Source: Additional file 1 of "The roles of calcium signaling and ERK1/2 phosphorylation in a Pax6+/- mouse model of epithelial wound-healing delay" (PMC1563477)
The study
The authors grow primary corneal epithelial cells from Pax6+/+ and Pax6+/- mice as monolayers, wound them mechanically, and test how Pax6 dosage, calcium, ERK1/2 and EGF bear on the response to wounding.

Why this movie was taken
It is the untreated control for movies of cultures wounded in calcium-free medium or with thapsigargin, which depletes intracellular calcium stores. The caption says only "control"; the text indicates Pax6+/+ cells in normal calcium-containing saline. Cells are loaded with Fluo-3, a dye that brightens when intracellular calcium rises, shown in false colour: red is the highest calcium, blue/violet the lowest. Single panel, widefield fluorescence, 10x objective. An approximately circular wound is made with a needle; imaging normally starts before injury. The movie represents 2 min in 46 frames; the Methods give 2 s intervals, so the exact frame interval is unsure. No clock, scale bar or wound label is printed.

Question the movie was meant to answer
Does intracellular calcium change after a mechanical wound in untreated cells, and if so, where and when?

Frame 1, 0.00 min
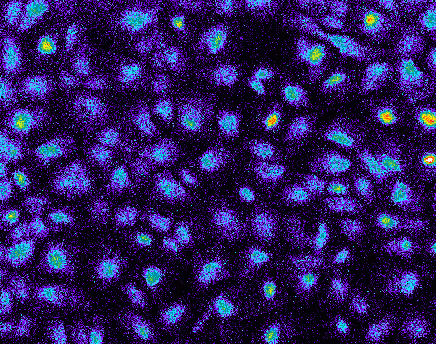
The corneal epithelial monolayer appears to be at rest, with cytosolic calcium low in most cells and no wound visible. Epithelial cells hold free calcium near 100 nM by pumping it out across the plasma membrane and into the endoplasmic reticulum, so both the medium and the stores sit behind steep gradients. In other epithelia, a mechanical tear lets calcium flood into damaged cells, while ATP spilled from them acts on neighbours' P2Y receptors and IP3 passes through gap junctions; both routes release stored calcium. This control, with outside calcium and stores intact, asks whether these Pax6+/+ cells mount such a response, and how far it reaches.

Fluo-3 is weak to moderate in most cells and strongest over their centres, probably because the cell body around the nucleus is thickest and holds most dye; the thin margins between neighbours are nearly dark. A few scattered, mostly compact cells are much brighter. They may have raised calcium through stress or spontaneous activity, but Fluo-3 is not ratiometric, so rounding or heavier dye loading could produce the same signal. The bright cells form no ring or gradient around a damaged site, so this mosaic serves as the baseline: a wound response should appear as each cell brightening relative to itself.

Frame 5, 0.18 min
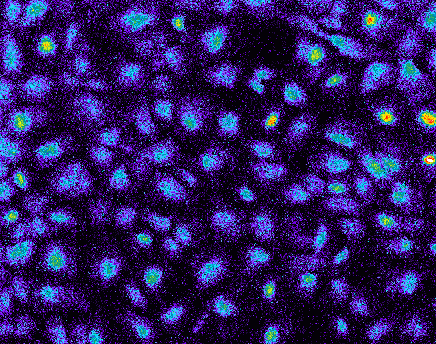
The monolayer is still unwounded and almost entirely at rest: no cell is torn or displaced, and nearly every cell holds its calcium within frame-to-frame noise over about ten seconds. Calcium entry and leak from the stores therefore seem balanced by pumping.

One cell is an exception. It lies against a neighbour it partly overlaps, and its Fluo-3 signal climbs by roughly half or more over the last three frames, while that neighbour and the surrounding cells stay flat. This is probably a spontaneous slow release or entry confined to one cell, although an effect of the approaching needle cannot be excluded. Nothing spreads from it, so a calcium rise does not by itself start a wave here.

The scattered bright cells hold nearly the same level throughout. That weakens the idea that they are firing brief spikes, and fits better with compact shape, heavier dye loading or a sustained elevation in stressed cells. Dye bleaching and leakage are negligible so far, which makes any later abrupt, spatially ordered rise easier to attribute to injury.

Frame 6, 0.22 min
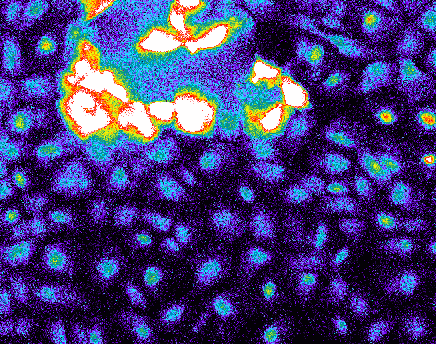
The needle has wounded the monolayer, and within one frame (about 2 to 3 s) cells at and inside the injury raise calcium steeply. Fluo-3 saturates in a broken ring of contiguous cells and in clumps within it, while cells seen there before are lost or obscured. So fast a rise probably combines calcium entry through torn membranes or stretch-opened channels with release from stores; this control alone cannot separate them.

The response is still very local. A cell on the lower margin, between saturated neighbours, is barely brighter than before, and cells one or two rows out remain near baseline. Direct damage could explain this first rise; any relay by ATP or gap junctions has yet to show.

The diffuse signal across the wound is probably Fluo-3 spilled from ruptured cells and meeting millimolar calcium in the saline, plus out-of-focus glare, rather than cytosolic calcium. Saturation also hides which cells rose most.

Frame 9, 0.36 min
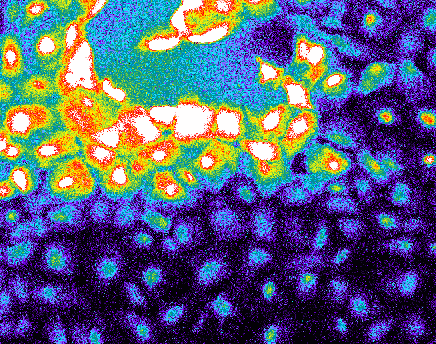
The injury signal is now being relayed through the monolayer: over about eight seconds, intact cells raise calcium in sequence, roughly one row every 3 to 4 s. The dim cell in the lower margin saturates first along with some first-row neighbours, then cells two to three rows out follow. Direct tearing cannot readily explain these delayed rises. Distant responders still brighten steeply, several saturating over their centres, so each cell probably amplifies the signal, most likely by IP3-driven store release, perhaps with calcium entry.

The front is uneven. It reaches further beside and below the wound's left part than to its right. There, a compact bright cell at the upper-right margin saturates, so its earlier signal was not maximal, but the bright cells further right stay unchanged. The cell that was already climbing before injury levels off there, out of step with the wave. Patchy coupling or uneven ATP spread could explain the lag; the frames cannot distinguish gap-junction from extracellular relay.

One large margin cell, saturated at wounding, fades while the wound fluid brightens. It is probably leaking Fluo-3 through a torn membrane, although calcium clearance could contribute.

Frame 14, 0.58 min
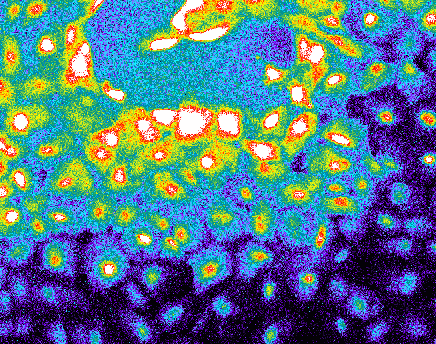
The calcium wave is still moving outward while the cells it first recruited begin to recover. Over about 13 s, roughly two to three further rows below the wound respond, and the lagging right side joins in as elongated cells there brighten. The front seems somewhat slower than before, and several new responders peak below saturation, as expected if the relayed messenger is weakening with distance.

Recruitment is uneven: one outlying cell saturates within about 5 s while its adjacent neighbour barely changes. Cells probably differ in P2Y receptor number, coupling or store content, so this does not settle the relay route.

Behind the front, second- and third-row cells fade gradually, probably because SERCA and plasma-membrane pumps clear calcium. Cells ahead of the front stay steady, arguing against bleaching. Several margin cells remain saturated, consistent with continued entry or damage. The large fading margin cell is now nearly lost in its surroundings, strengthening the dye-leak reading. The wound fluid dims near that cell but brightens toward the wound's upper right, as expected if spilled dye is spreading across the wound.

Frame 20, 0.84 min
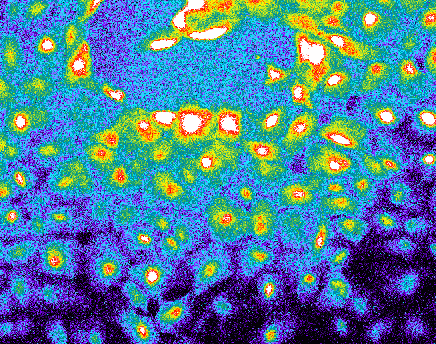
The calcium wave is slowing and patchy at its edge, while recovery spreads through the rows behind it. Over about 16 s it recruits about two more rows below the wound and reaches the lower edge of the field, so roughly one row every 6 to 8 s compared with every 3 to 4 s at first. The newly recruited cells also brighten more slowly: many outer cells take about 8 to 15 s to climb, where cells near the wound took about 3 s. The slowing therefore probably lies both in how long the fading messenger takes to reach threshold and in slower release within weakly stimulated cells. A diluting ATP cloud or passive IP3 spread would both fit.

To the wound's right, two cells already bright ahead of the front saturate one after the other, the nearer first. Their earlier brightness was therefore not a maximal calcium load. Several cells further out, especially toward the lower right, stay at baseline.

Cells on the left and in the inner lower rows keep fading, as expected if pumps are clearing calcium. One cell behind the front brightens late, so sensitivity also matters. Several margin cells remain saturated, consistent with continuing calcium entry there.

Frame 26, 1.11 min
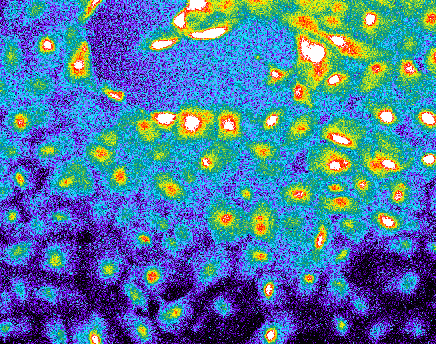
Within the field the wave is near its limit, though it has already run out of view at the left and lower edges; recovery now dominates most of the monolayer. Over about 16 s, new calcium rises are confined to the outer right side and a few outlying cells below. To the right, an overlapping cell pair brightens first, including the cell that was climbing before injury, then two cells farther out leave their own baselines. These two climb over roughly 10 to 15 s, as expected of slow release in weakly stimulated cells, whereas a cell below them peaks within about 3 s and fades by the end.

That brief transient suggests one pulse of store release followed by SERCA and plasma-membrane pumping. Cells beyond the sparse patch at lower right remain at baseline; lost contacts or diluted ATP could explain this.

Cells on the left and below keep recovering. Several margin cells remain partly saturated, though some shrink in saturated area, so their elevation is prolonged and perhaps beginning to resolve.

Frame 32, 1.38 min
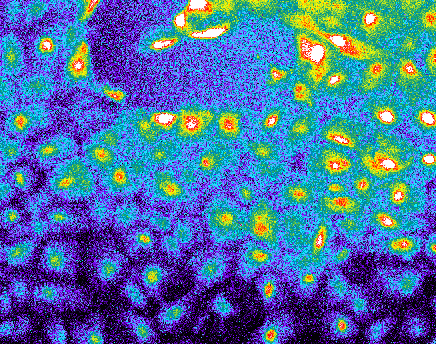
The wave has dwindled to isolated late responders while most recruited cells keep restoring low calcium. One cell bordering the sparse patch at lower right, just beyond a responder whose saturated core is shrinking, climbs over roughly 12 s and reaches partial saturation by the end. A neighbour toward the right edge also brightens. The relay therefore still crosses a cell row there, but only after a long delay, as expected if a dilute messenger just reaches threshold and store release then amplifies it.

Farther down, another cell climbs over about 15 s to a similar peak. The nearest cells on its wound side responded earlier and are already dimming. A slow cell-to-cell IP3 relay and a less sensitive cell answering lingering ATP both fit this sequence, so it does not favour either route; spontaneous activity is also possible. The cell across the sparse patch barely changes.

Recent responders, including outlying cells below, lose their saturated cores, consistent with continued pumping. Lower-margin cells also decline, so their elevation is resolving, while several upper-margin cells remain saturated, perhaps through persistent entry or damage.

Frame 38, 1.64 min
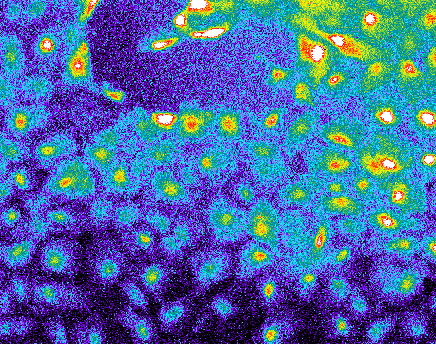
Recovery now dominates, and the last recruitment is weak and slow. The cell across the sparse patch, nearly unchanged until now, gradually gains Fluo-3 signal over about 15 s without saturating. Its wide, thin margin lights up with it and fills much of the patch, so the patch is largely flat cytoplasm rather than bare ground. It lies at ordinary cell spacing from the previous responder bordering the patch and follows it by about 10 s, so contact relay and diffusing ATP fit equally well. A cell below it also begins a slow rise. A messenger close to threshold would probably release only part of each cell's store.

A small cell on the near side of the patch, which gave a brief transient half a minute ago, climbs again slowly. Its first pulse therefore did not exhaust its store or end its stimulation.

The responder bordering the patch loses its bright core within about 10 s, and cells nearer the wound on the right also dim, consistent with pumps outpacing release. A cell at the right edge still climbs.

Lower-margin cells decline further except one that stays saturated, as do several upper-margin cells, probably through continuing entry or damage. The large margin cell that had faded is now dimmer over its centre than at rest, which calcium clearance alone cannot readily explain and dye loss can.

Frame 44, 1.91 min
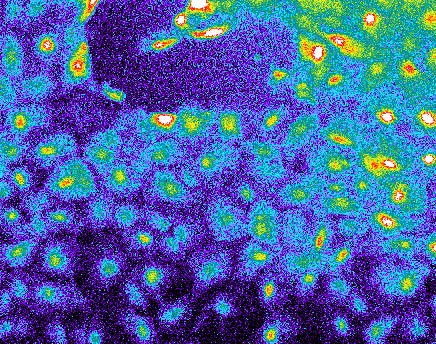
The monolayer is now almost entirely in recovery: no cell begins a clear new calcium rise over these 16 s, so the relayed messenger is probably falling below threshold. Two slow rises already under way continue near the sparse patch, in the cell climbing for a second time and in the cell below the patch, so weak stimulation has not quite ended. The cell across the sparse patch stops climbing and holds a moderate level, as if weak release and pumping briefly balance.

Two lower-margin cells beside the persistently saturated one lose Fluo-3 signal steadily, and several responders to the right of the wound dim or lose part of their saturated cores. This gradual fall, against rises of a few seconds near the wound, fits SERCA and plasma-membrane pumps working after release channels close. Outlying cells below mostly hold steady, so bleaching explains little of it.

Some upper-margin cells keep shrinking in saturated area, so their elevation is resolving, only later. The one lower-margin cell still saturated shows that contact with the wound alone does not set duration; membrane damage or continuing entry probably differs between neighbours. The wound fluid dims further as spilled dye probably disperses.

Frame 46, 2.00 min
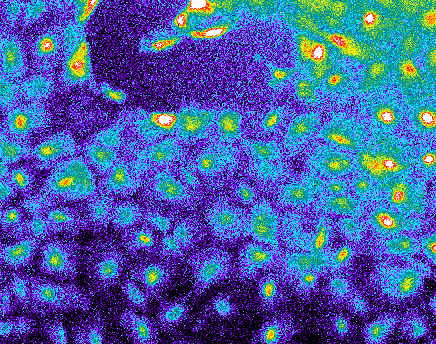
The monolayer barely changes over these last 5 s or so: no cell begins a new calcium rise, and recovery is too slow to show beyond noise in most cells. One late responder to the wound's right loses a little more of its saturated core, consistent with continued pumping. The saturated lower-margin cell and several upper-margin cells hold, so their calcium handling has not recovered by the end, about 1.8 min after wounding.

In this control, then, injury raises calcium at the margin within one frame, and a weakening wave carries the rise outward through intact cells for over a minute. Most recruited cells then clear calcium over tens of seconds, while some at the margin and to the right stay elevated. The order of recruitment shows a relayed signal, but separating calcium entry from store release needs the calcium-free and thapsigargin cultures, and even those would not by themselves distinguish ATP from gap-junctional relay.

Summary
Corneal epithelial cells keep cytosolic calcium low by pumping it out of the cell and into stores, so injury can raise it quickly. The monolayer is nearly steady until 0.18 min; some compact cells are bright beforehand, and one cell starts a slow rise of its own that its neighbours do not follow. At 0.22 min the needle tears the sheet, and margin cells saturate within one frame, probably through calcium entry plus store release. By 0.36 min intact cells two to three rows out have risen in sequence, too late for direct tearing. The wave advances at about one row per 3 to 4 s, then slows to about one row per 6 to 8 s, and each cell's rise lengthens from about 3 s to 10 s or more, as expected if a relayed messenger is nearing threshold. By 0.84 min it has reached the left, lower and right edges of the field, while earlier responders fade. From 1.1 to 1.6 min only scattered cells join, mostly at lower right. By 1.91 min no new rise begins. Most responders clear calcium over tens of seconds, probably by pumping, but some margin and right-side cells remain elevated at 2.00 min.

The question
Yes. Calcium rises after wounding, first at the margin within one frame (0.22 min), then outward through intact cells (0.36 to 0.84 min), with sparse, slow late responses that start by about 1.64 min. Recovery begins nearest the left and lower wound and is incomplete at 2.00 min. The order of recruitment and the almost steady baseline make spontaneous activity or bleaching an unlikely explanation, although the one cell rising before injury shows that single-cell events do occur. The movie answers whether, where and when clearly for this one culture. It answers only partly how much and how far: Fluo-3 saturates, is not ratiometric, and the wave runs out of the field. Alone it cannot separate entry from stores. The companion movies help: the margin flash persists with thapsigargin but the wave fails to spread, whereas in calcium-free medium the margin response is lost and a weak wave still travels. ATP and gap junctions remain unseparated, and other work on corneal epithelium differs: apyrase cut the far reach of a wound wave in co-cultures (PMC3436752), but neither apyrase nor a gap-junction inhibitor reduced cell recruitment by waves from single laser-torn cells (PMC11023258).

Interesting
1. Late recruitment at lower right passes from cell to cell at ordinary spacing (1.1 to 1.6 min), ending in a large flat cell whose thin margin covers much of the apparently sparse patch. One cell beside it gives a brief transient near 0.84 min and then climbs again from about 1.4 min. The sequence and second rise are clear; the route and cause are uncertain. Test with apyrase, P2Y antagonists, gap-junction blockers or a pre-made cell-free gap.

2. One lower-margin cell remains saturated to 2.00 min while two adjacent margin cells fade. Neighbours may differ in membrane resealing or continuing entry. The difference is clear; its cause is uncertain. Test by adding propidium iodide at and after wounding, and by chelating external calcium after the wave.

3. Cells left of and below the wound end at about a quarter of their peak rise, whereas those to the right end at about 60%. Later recruitment explains part of this; prolonged ATP exposure, slower clearance or overlapping cells at upper right could contribute. In the calcium-free companion most responders return to baseline, so continued entry may sustain the elevation. Saturation makes these fractions approximate. Confidence is moderate for the asymmetry, low for its cause. Test with longer ratiometric recordings aligned to each cell's onset, under controlled flow, across repeated wounds.

